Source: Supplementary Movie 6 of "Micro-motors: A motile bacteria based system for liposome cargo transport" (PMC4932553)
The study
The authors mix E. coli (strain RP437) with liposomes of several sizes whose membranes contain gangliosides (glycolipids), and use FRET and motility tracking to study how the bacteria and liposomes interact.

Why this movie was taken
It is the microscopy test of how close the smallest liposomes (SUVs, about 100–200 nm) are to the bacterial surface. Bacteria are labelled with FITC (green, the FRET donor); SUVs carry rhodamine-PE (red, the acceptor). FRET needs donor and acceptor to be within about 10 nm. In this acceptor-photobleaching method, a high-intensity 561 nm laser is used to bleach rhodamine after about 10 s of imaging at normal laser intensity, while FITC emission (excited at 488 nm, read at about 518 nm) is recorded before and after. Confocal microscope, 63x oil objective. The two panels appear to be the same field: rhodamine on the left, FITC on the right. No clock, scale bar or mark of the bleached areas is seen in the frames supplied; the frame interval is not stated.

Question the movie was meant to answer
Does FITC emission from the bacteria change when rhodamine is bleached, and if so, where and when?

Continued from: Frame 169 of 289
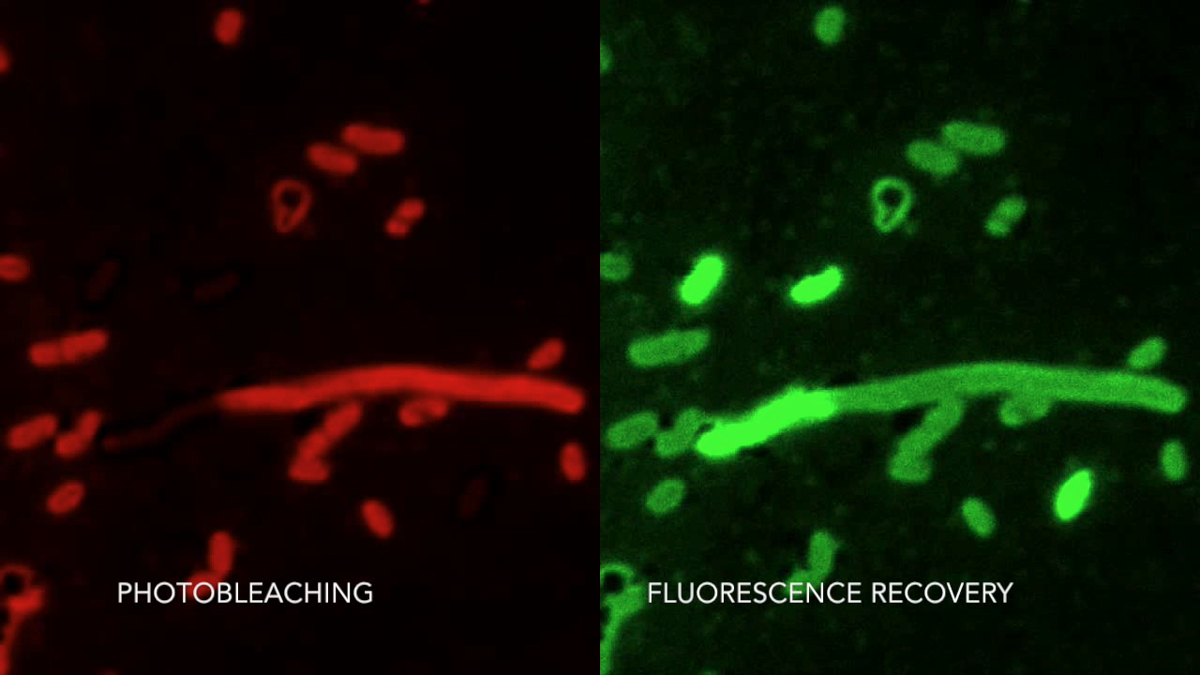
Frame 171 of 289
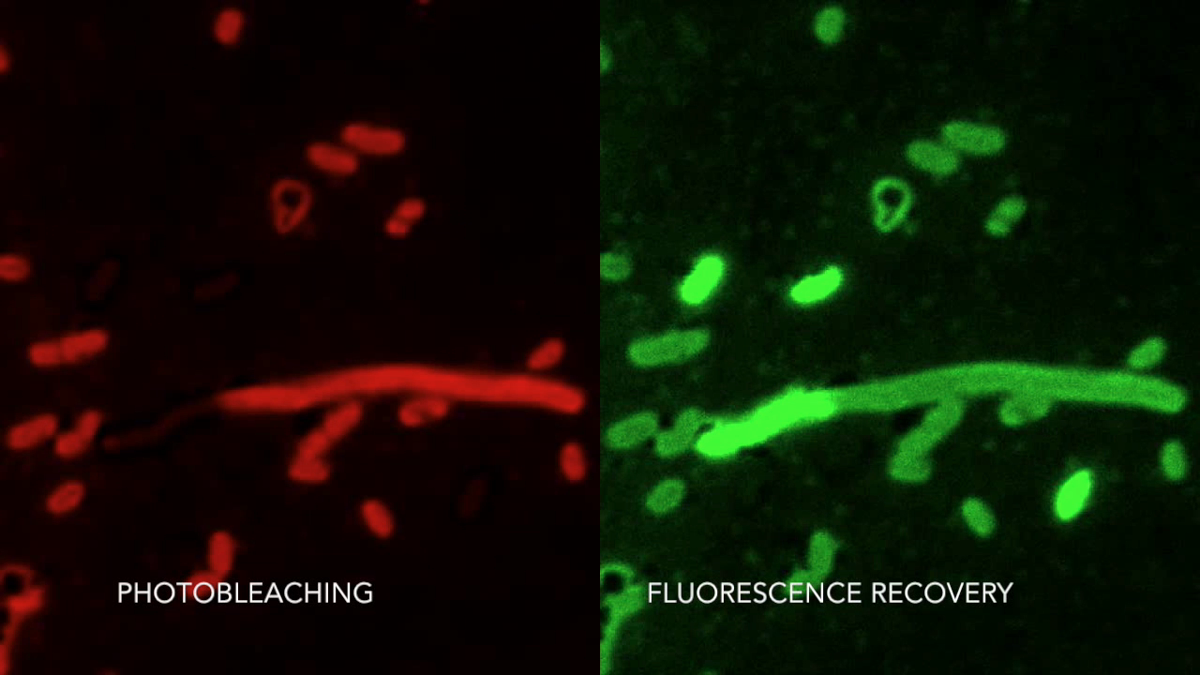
The bacteria are still in the held exposure of frame 130, so this step tests neither lipid mobility nor the permanence of the FITC release.

The residual rhodamine on the treated cells needs care. It is surrounded by a margin darker than the general background, and on the filament it forms a line much narrower than the FITC-labelled body. Bleaching of dim label around the cells could darken that margin, but similar dark patches beside untreated stretches suggest image processing. The trace is therefore a poor measure of how much rhodamine survived or of FITC bleed-through, and the size of any 1% return is uncertain. The roughly 90% loss of rhodamine against a doubling or more of FITC is far larger than such an effect, so the case for FRET stands.

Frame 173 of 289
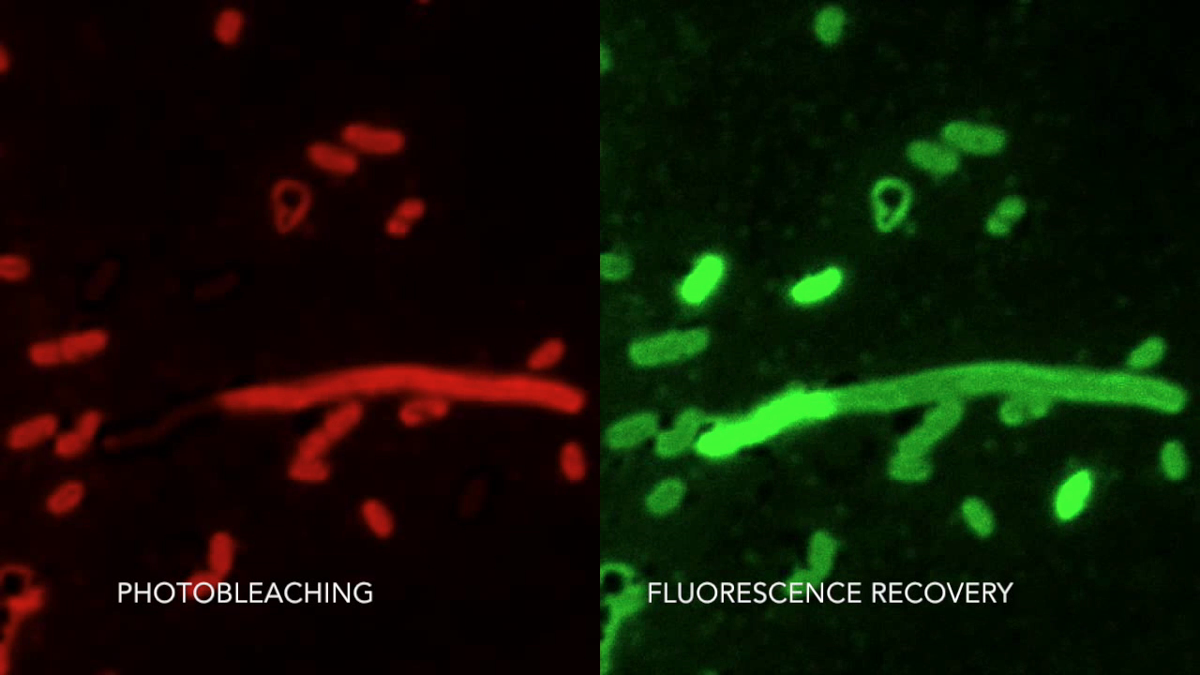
The bacteria enter a third post-bleach exposure with the released state intact. Rhodamine on the treated rods does not rise further, their FITC stays at the display ceiling, and the filament's border keeps its place and width, so no lipid exchange is detectable. Untreated cells drift on by about 1%, with rhodamine down and FITC up.

The geometry behind this FRET is worth weighing. An intact, round SUV 100–200 nm wide would bring only a small patch of its bilayer within 10 nm of the envelope, and optical blur makes scattered contacts look continuous. Yet FITC at least doubled over the whole treated bodies, so a large share of it was probably quenched. That would be hard to reach through sparse point contacts. Dense packing, flattening against the surface, or lipid transfer into the outer membrane would bring more acceptor into range, but these frames cannot tell which occurs.

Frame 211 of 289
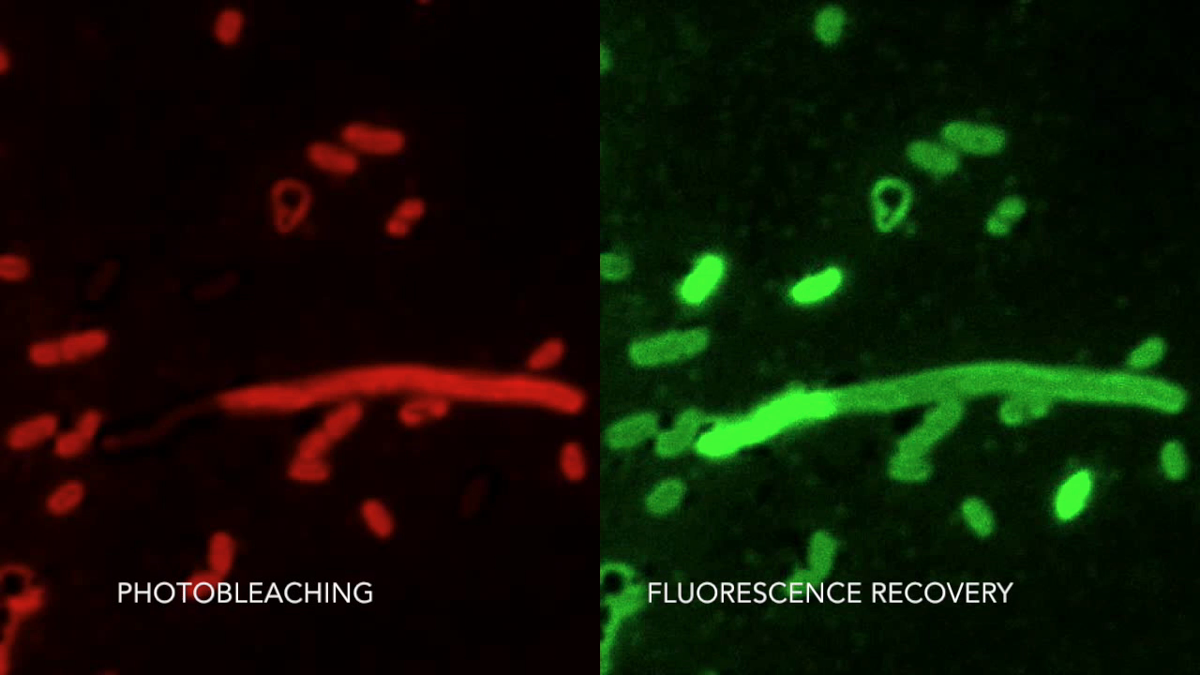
The bacteria are in the same exposure as frame 173, so what looks like a long quiet interval adds no elapsed time. The evidence for persistence still rests on three post-bleach exposures.

Across those three, the treated cells test two routes of resupply. The short rods were bleached along their whole length, so intact lipid could reach them only from outside, by fresh SUV binding or transfer. The filament also has unbleached lipid on the same cell, yet its border neither moves nor softens. Both routes are therefore inactive, or too slow to see, which fits firmly bound SUVs or lipid held in a poorly mixing envelope. In other work the E. coli outer membrane does hold its components in place: OmpA shows no long-range recovery in 15 minutes (PMC3637615), and only about 9% of lipopolysaccharide is mobile (PMC13043748). Those results concern native components, not liposome lipid.

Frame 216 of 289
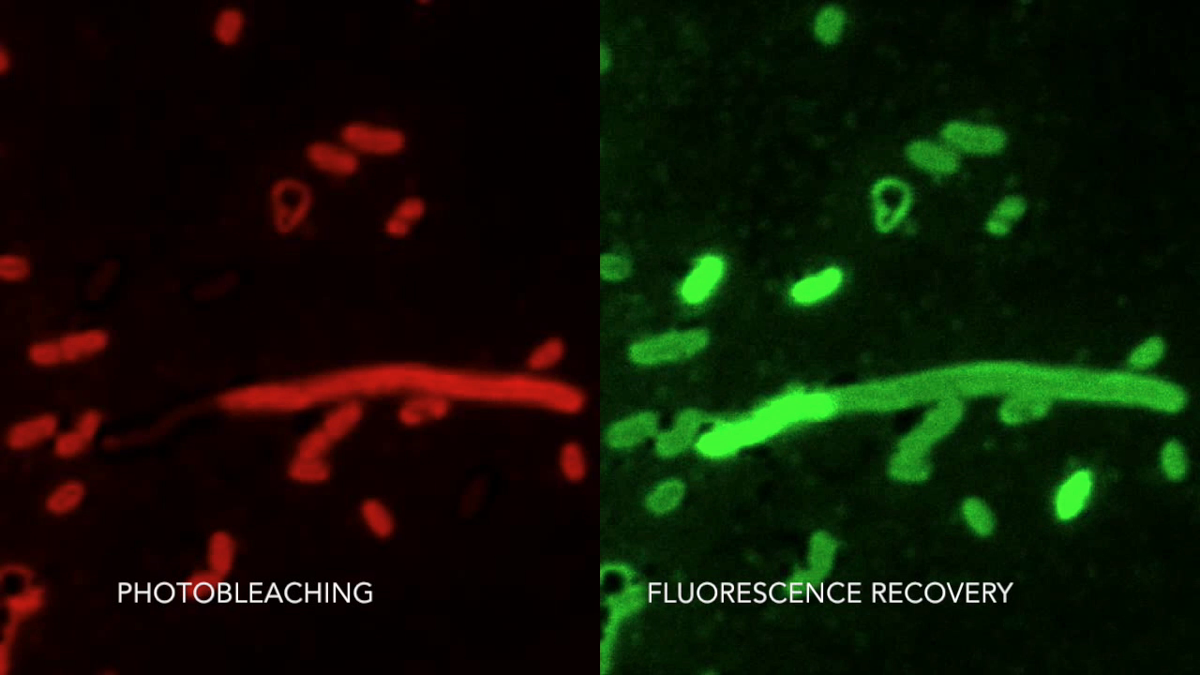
The bacteria keep the post-bleach state in a fourth exposure, which is an independent test although it comes only five frames after the last one described. Rhodamine on the treated rods stays about 90% below its starting level, their FITC stays at the display ceiling, and the filament's border holds its place and width.

The clipped FITC could hide partial re-quenching if a little intact lipid arrived, so the lack of rhodamine is the better evidence against resupply, although the processed, darkened margins limit how small a return could be seen.

Untreated cells continue their slow opposite change. Since the start their FITC has risen by roughly 7% and their rhodamine has fallen by about 5%, which fits a gradual loss of acceptor under normal imaging light releasing a little donor everywhere. The background between cells also brightens slightly in FITC, so part of the rise may be instrument drift.

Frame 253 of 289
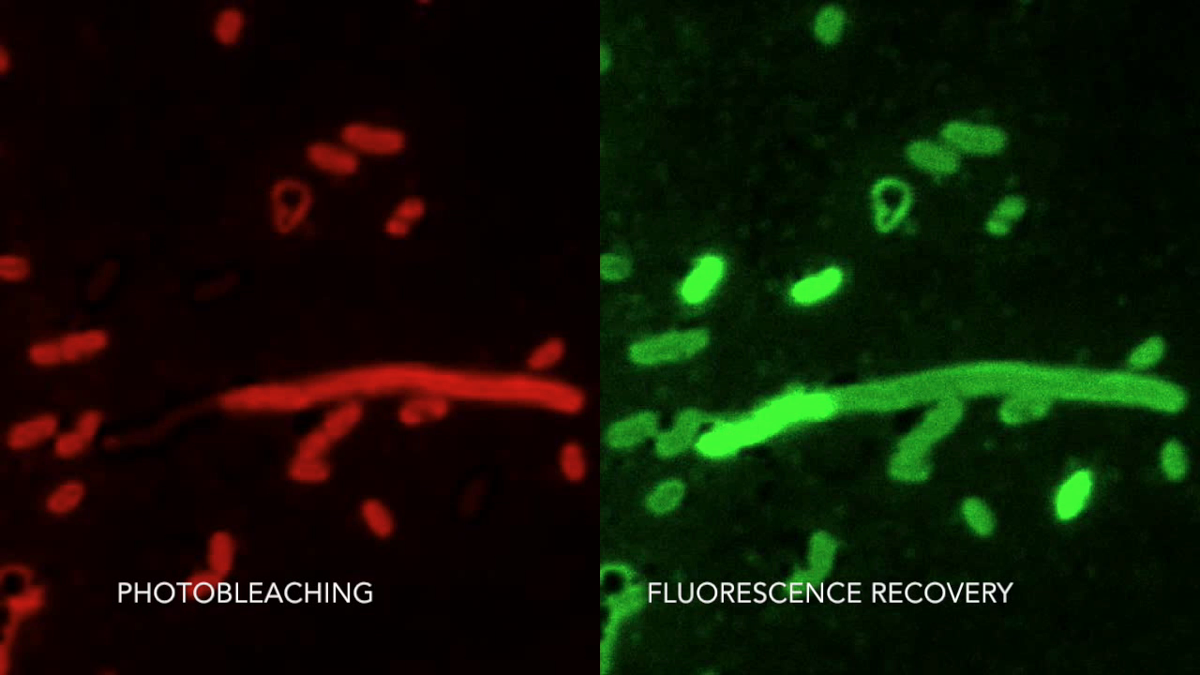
The bacteria are shown in the same exposure as frame 216, so this run of frames does not lengthen the test of resupply or lipid mixing.

The four post-bleach exposures do allow a look at the released donor. Energy transfer normally shortens a donor's excited state and so partly protects it from bleaching, which means the released FITC should now bleach faster than FITC on untreated cells. The clipped cell bodies cannot show this, but the dimmer margins of the treated rods are about 3–5% lower than just after bleaching, while untreated FITC has risen by about 4%. Faster FITC bleaching would do this; so would slight re-quenching by returning rhodamine. Most of that fall came between the first two post-bleach exposures, which a steady bleaching rate would not predict.

The treated cells also keep their FITC outlines and positions, so acceptor destruction caused no visible collapse or detachment. Subtler membrane damage from the strong light cannot be judged here.

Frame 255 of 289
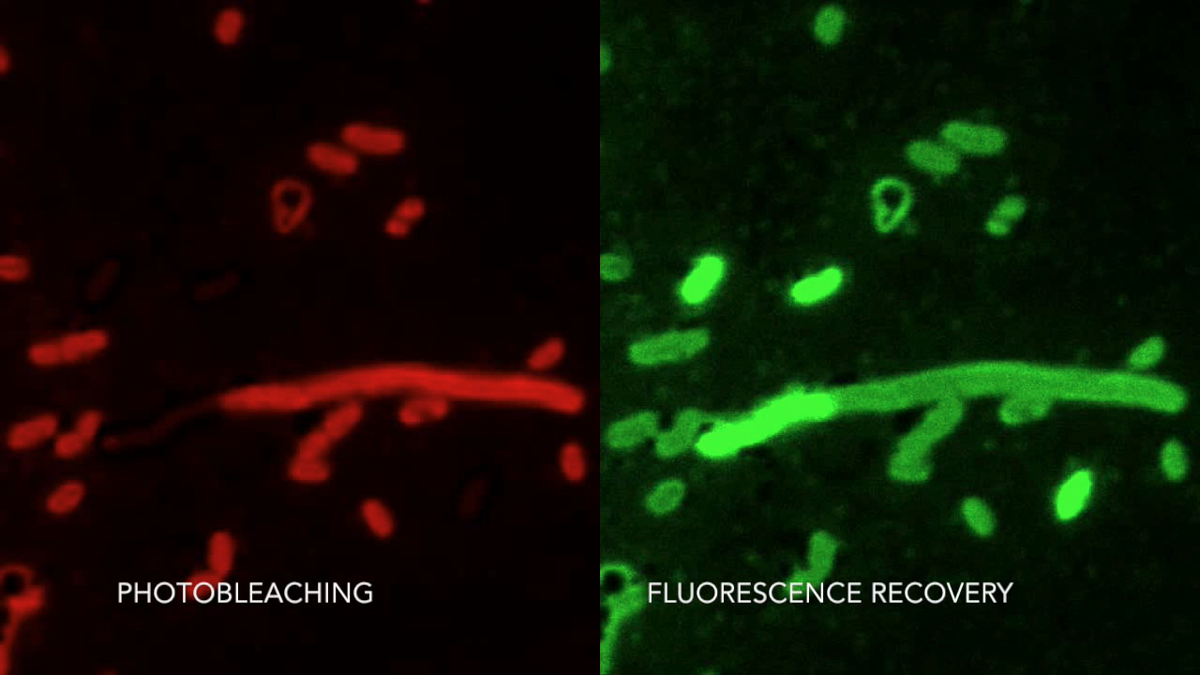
The bacteria are in the same held exposure as frame 253, so this step carries no new evidence about lipid exchange.

The small spot of rhodamine left at the filament's treated pole has been present since the bleach and has not spread. The pole keeps about a fifth of its original signal, against roughly a tenth along the rest of the treated stretch. It was the most richly labelled place on the cell, so some lipid label probably survived there, though the processed margins make the amount uncertain.

The filament's border probably just marks where the bleaching light ended. A division septum holding the lipid back would have to lie exactly there by chance, and no constriction is evident. Firmly bound SUVs, or lipid in a poorly mixing envelope, remain the simpler readings.

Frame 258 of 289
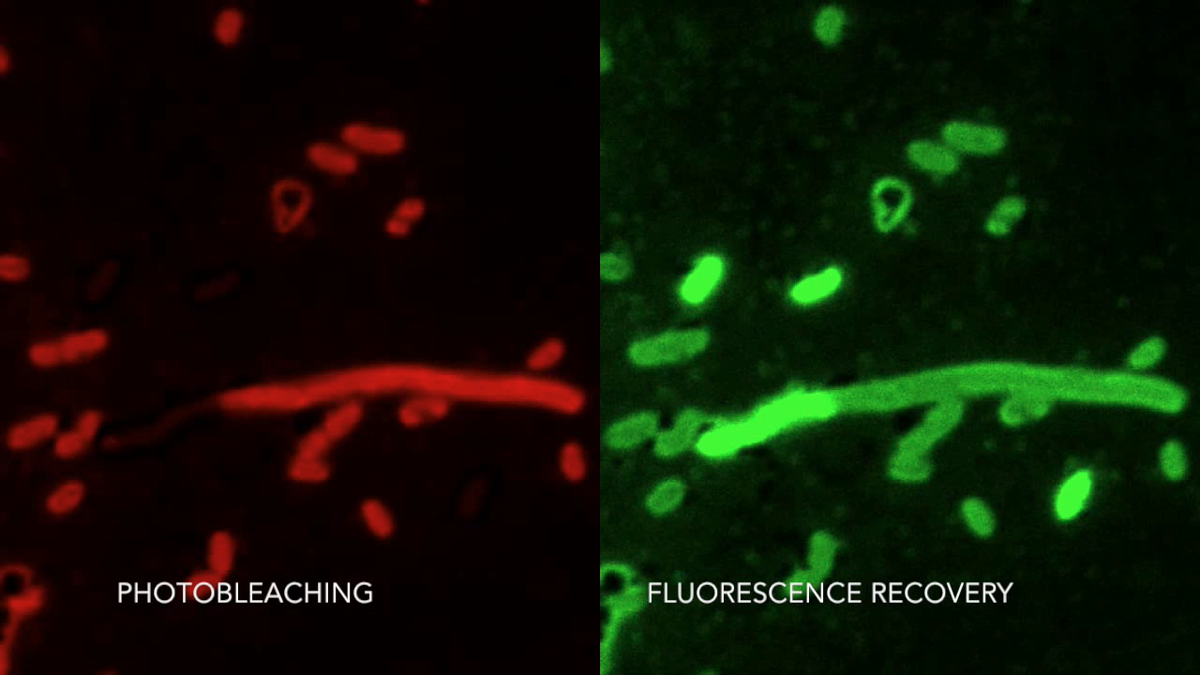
The bacteria keep the post-bleach state in a fifth exposure, so this step is real although it spans only three frames. Rhodamine does not return to the treated rods or the filament's treated end beyond a trace, their FITC stays at the display ceiling, and the filament's border holds its place and width in both dyes. Donor and intact acceptor are not detectably re-pairing, either through fresh SUV binding or through lipid moving along the filament.

Untreated cells remain far below the released FITC level but are not unchanged. Since the first exposure their FITC has risen about 8% and their rhodamine has fallen 6–7%, in every cell compared. The rod touching the filament's bright tip has changed slightly more, by about 10% and 9%, perhaps from stray bleaching light and glare. Small differences in how rim-like some cells look are no larger than the image grain, so they are not evidence of label moving within the envelope.

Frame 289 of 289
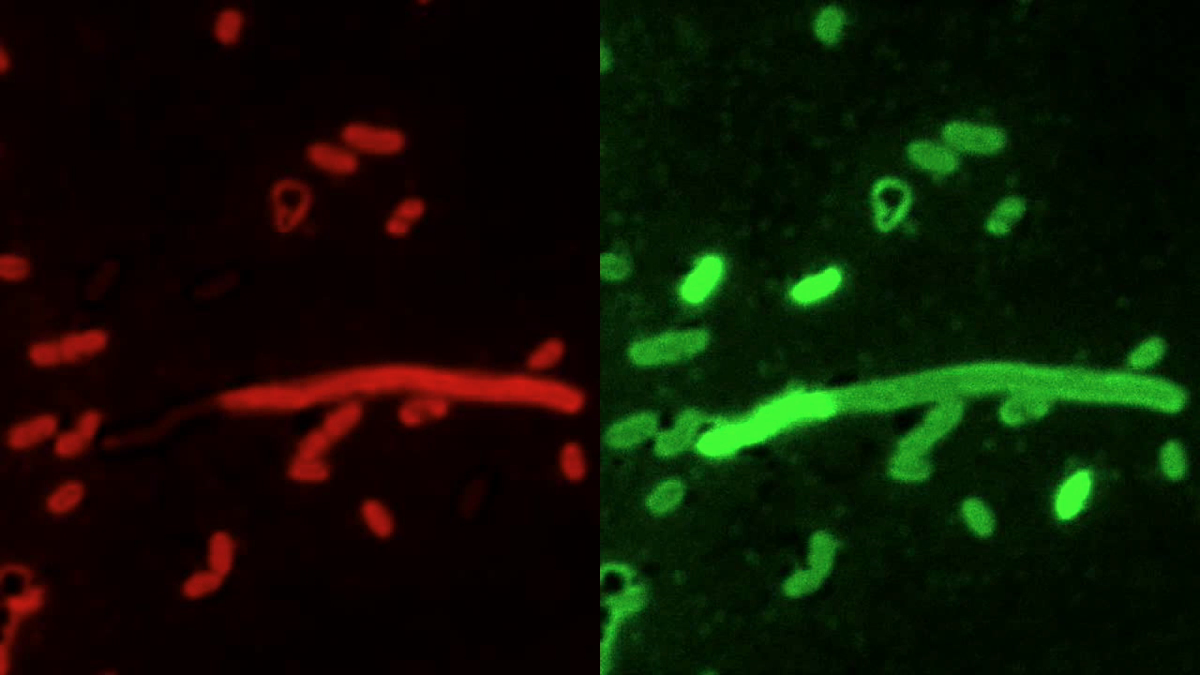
The bacteria end the movie in the same exposure as frame 258, with only the captions fading. A bent pair of joined rods comes fully into view again; since the first exposure its FITC has risen about 7% and its rhodamine has fallen about 6%, like other untreated cells, giving one more control.

The movie therefore answers its question: FITC brightens where rhodamine is destroyed, between one exposure and the next, and stays bright in all five post-bleach exposures. At least part of the SUV lipid thus sat within about 10 nm of FITC on these cells. The slow opposite drift on untreated cells points the same way, if normal imaging light is gradually bleaching their rhodamine. Whether SUVs remain whole on the surface or have passed lipid into the outer membrane is still open.

The record contains only seven different images, and no clock, so it cannot give an exchange rate. If the two baseline images fill the roughly 10 s of imaging in the method, the post-bleach images span some 20 s, but that is a guess.

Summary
E. coli envelopes labelled with FITC carry rhodamine-PE lipid delivered by SUVs. Where the dyes lie within about 10 nm, FITC passes energy to rhodamine and its own emission is quenched. The movie holds only seven different exposures, each kept on screen for about 43 frames (the last for fewer): two before bleaching (from frames 2 and 44) and five after (from frames 87, 130, 173, 216 and 258). In the first two, both dyes stay on nearly every cell within about 1%, and no cell moves, so the cells are probably immobilised. Between frames 86 and 87, three short rods and one end of a long filament lose about 90% of their rhodamine, and the same envelopes at least double in FITC. In all five later exposures rhodamine does not return beyond a trace, FITC bodies stay at the display ceiling, and the filament's border holds. Untreated cells are not perfectly steady: over the seven exposures their FITC rises about 8% and their rhodamine falls 6–7%, step by step. The exposure interval is not stated, so no exchange rate follows.

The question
Yes: FITC emission rises when rhodamine is destroyed. The large rise occurs only on the three bleached rods and the filament's bleached end, between the exposures that meet at frames 86 and 87, and it lasts to the end. The two baseline exposures, the untreated cells (1–2% change at that step) and the filament's unbleached part give controls in the same field. The movie answers where clearly, and when only as between two exposures, not in seconds. It strongly supports FRET. Bodies at least double and unclipped margins rise nearly threefold, so on a roughly linear display at least half of the FITC excitations were being transferred. Clipping prevents a true efficiency, rhodamine photoconversion is not formally excluded, and intact SUVs cannot be told from lipid transferred into the outer membrane.

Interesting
1. The filament's border between bleached and intact lipid stays in place, about half a rod's width across, through five exposures. Separate, firmly bound SUVs could explain this, as could slow mixing in the outer membrane, where native OmpA and most lipopolysaccharide hardly move (PMC3637615, PMC13043748). A lipid probe in the E. coli plasma membrane diffuses at about 1 µm² per second (PMC4276291), which would soften such a border if the exposures span many seconds. I am confident in the border, not the cause. Timed FRAP alongside cryo-electron microscopy would test for intact vesicles.

2. Untreated cells repeat the experiment faintly: rhodamine falls and FITC rises at each new exposure, near and far from the bleached cells. Gradual acceptor bleaching by normal imaging light would do this, but FITC background also rises, so drift may contribute. Cells with FITC alone, imaged the same way, would separate the two.

3. Lipid loading is uneven: a hollow body carries about a quarter to a third less rhodamine for its FITC than rods do, and a long rod has one rhodamine dip of about a fifth, away from midcell, with no FITC dip. The hollow body may be a damaged envelope that binds fewer SUVs. Confidence is moderate for the pattern and low for the causes. Viability markers, plus bleaching the hollow body, would test this.

4. One cell is a long filament among short rods, probably after failed division. Whether SUVs, labelling or culture stress caused it is unknown, and one cell is weak evidence. Filament counts with and without SUVs, plus DNA staining, would help.

